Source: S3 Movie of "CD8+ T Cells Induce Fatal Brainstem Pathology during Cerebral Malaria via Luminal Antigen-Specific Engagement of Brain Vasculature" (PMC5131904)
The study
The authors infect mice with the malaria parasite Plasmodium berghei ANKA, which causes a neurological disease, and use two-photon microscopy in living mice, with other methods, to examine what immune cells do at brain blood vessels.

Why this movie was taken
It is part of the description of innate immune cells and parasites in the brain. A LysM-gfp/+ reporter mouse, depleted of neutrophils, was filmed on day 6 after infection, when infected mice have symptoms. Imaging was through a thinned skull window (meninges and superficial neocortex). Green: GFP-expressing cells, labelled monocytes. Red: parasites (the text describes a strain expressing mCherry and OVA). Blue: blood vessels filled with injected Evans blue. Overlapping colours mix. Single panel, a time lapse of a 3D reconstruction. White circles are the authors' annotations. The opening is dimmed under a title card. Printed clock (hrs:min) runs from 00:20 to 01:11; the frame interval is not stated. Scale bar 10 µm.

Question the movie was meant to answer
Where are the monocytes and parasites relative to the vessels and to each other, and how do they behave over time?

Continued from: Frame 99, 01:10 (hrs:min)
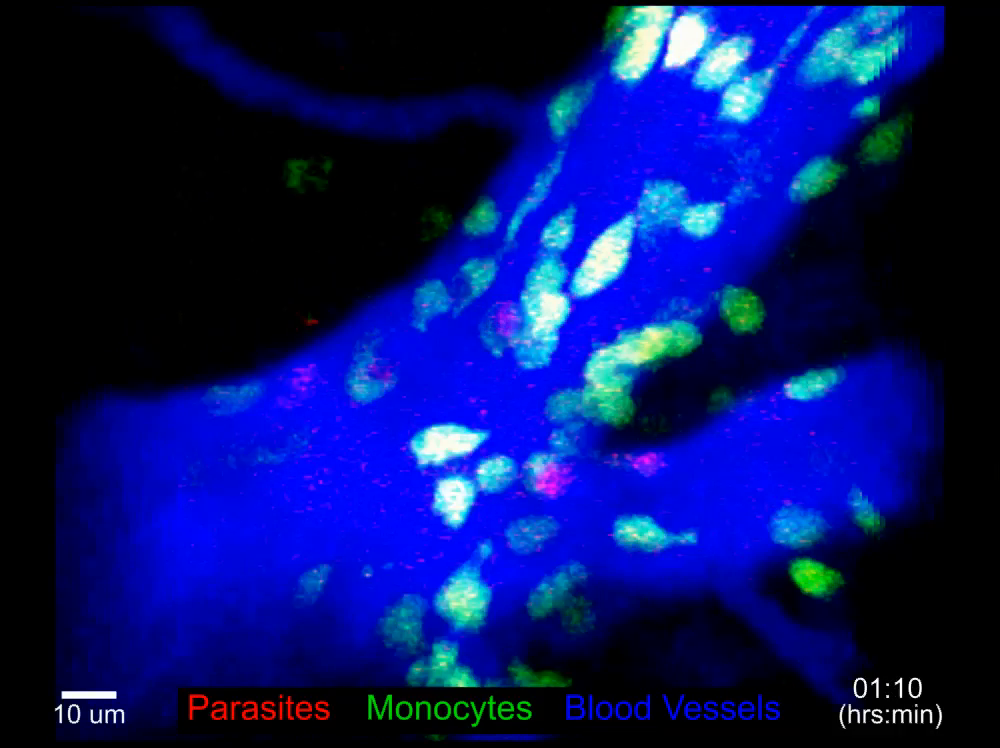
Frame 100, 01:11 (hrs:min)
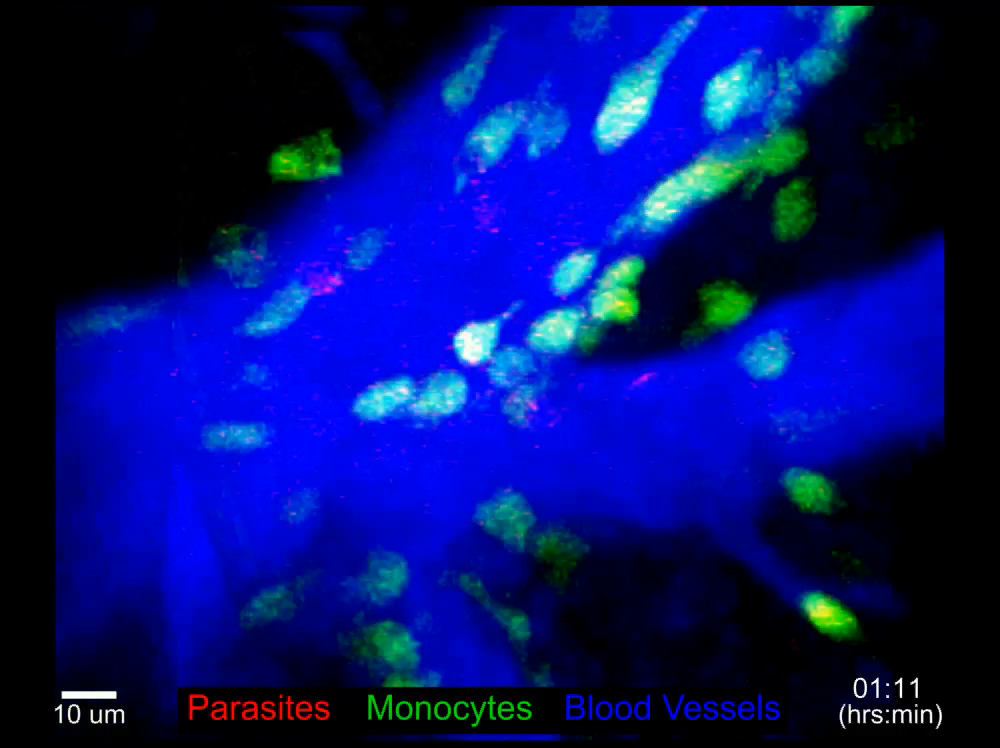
The system has not jumped to a new state: this scene, although stamped 01:11, is almost certainly an early time point shown out of order. Monocytes and parasite patches sit close to where they were at 00:20, as far apart as cells elsewhere in the film become in a minute or two. The GFP cell beyond the wall, which had faded about tenfold by 01:10, is back at full strength, and the wide branch has returned to its starting place about 15 µm away. Crawling at a few µm per minute could not do this, so nothing here should be read as recruitment, emigration, release or clearance after 01:10.

Read as the earliest view, it does say something about how the encounters began. An elongated monocyte already lies against the compact mCherry body, so that contact predates 00:20. The upper patch is diffuse with little GFP over it, which supports its later GFP cover being acquired during the film. The ragged body at the fork and the bare streak in the side branch are already present, so both were lodged before the recording shown. Monocytes already line the wall, so their arrival at this venule also came earlier.

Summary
Inflamed endothelium is probably capturing monocytes at this brain-surface venule, where they crawl, pause at parasite material and sometimes detach. At 00:20 GFP cells already line the vessel. By 00:28 one has crawled over 20 µm while parasite patches remain nearly fixed. From 00:32 to 00:44 monocytes cover the upper patch, and one cell then keeps GFP around it until 01:10. At 00:43 a second, dim patch arrives near there. By 00:52 a side-branch monocyte has met a patch and left it. By 00:59 a monocyte surrounds the compact patch. From 01:00 to 01:10 the dim patch moves about 25 µm along the wall, probably carried. Abrupt losses suggest release into flow. Drift of the vessel, about 15 µm by 01:10, and a probable depth shift affect small movements and brightness. The view stamped 01:11 is an early time point and is left out.

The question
The movie answers this largely. Many monocytes overlie the Evans blue-filled lumen, and their long tails and crawling fit intravascular cells (00:28, 00:44). Others lie outside the dye. Four parasite patches overlie the vessel and move only with it for 50 minutes, while monocytes stop beside them, rearrange or leave. The best candidates for uptake are the compact and upper patches: mCherry comes to occupy a gap in a monocyte's GFP, rimmed by GFP (compact 00:59–01:04, upper 01:05–01:10), after contact or cover lasting over half an hour. The fork body keeps GFP only along one side. A closed phagosome is still not proven, because a deep cup seen face-on would look the same, and the long-tailed monocyte also shows a GFP gap without mCherry. Single-plane optical sections would decide.

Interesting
1. Several tailed monocytes on the wide branch point their tails away from the fork (00:28, 00:44, 01:08), and the teardrop-shaped one advances body first toward it. Blood flow or a shared crawling cue could align them. The alignment is fairly clear, the cause uncertain. Measure flow direction with tracer beads and block LFA-1, Mac-1 or VLA-4.

2. The side-branch patch persists without GFP cover (00:28–01:10), even after a monocyte visits. It could be an infected red cell stuck to endothelium, or debris inside endothelium or an unlabelled phagocyte. I am confident it persists, not what it is. Label endothelium, red cells and parasite DNA, then use correlative electron microscopy.

3. The dim patch arrives at 00:43, almost stops, then moves 2–3 µm per minute after 01:00 with little GFP. A weakly labelled phagocyte may carry it. Meanwhile the compact mCherry falls to about a quarter and the other lodged patches brighten; a GFP cell beyond the compact site's wall fades even more, so a depth shift explains this better than digestion. mCherry also tends to persist in lysosomes (PMC3931630), so lasting signal does not show a live parasite. Confidence in a carrier is moderate. Use a second myeloid marker and a pH-sensitive parasite reporter.

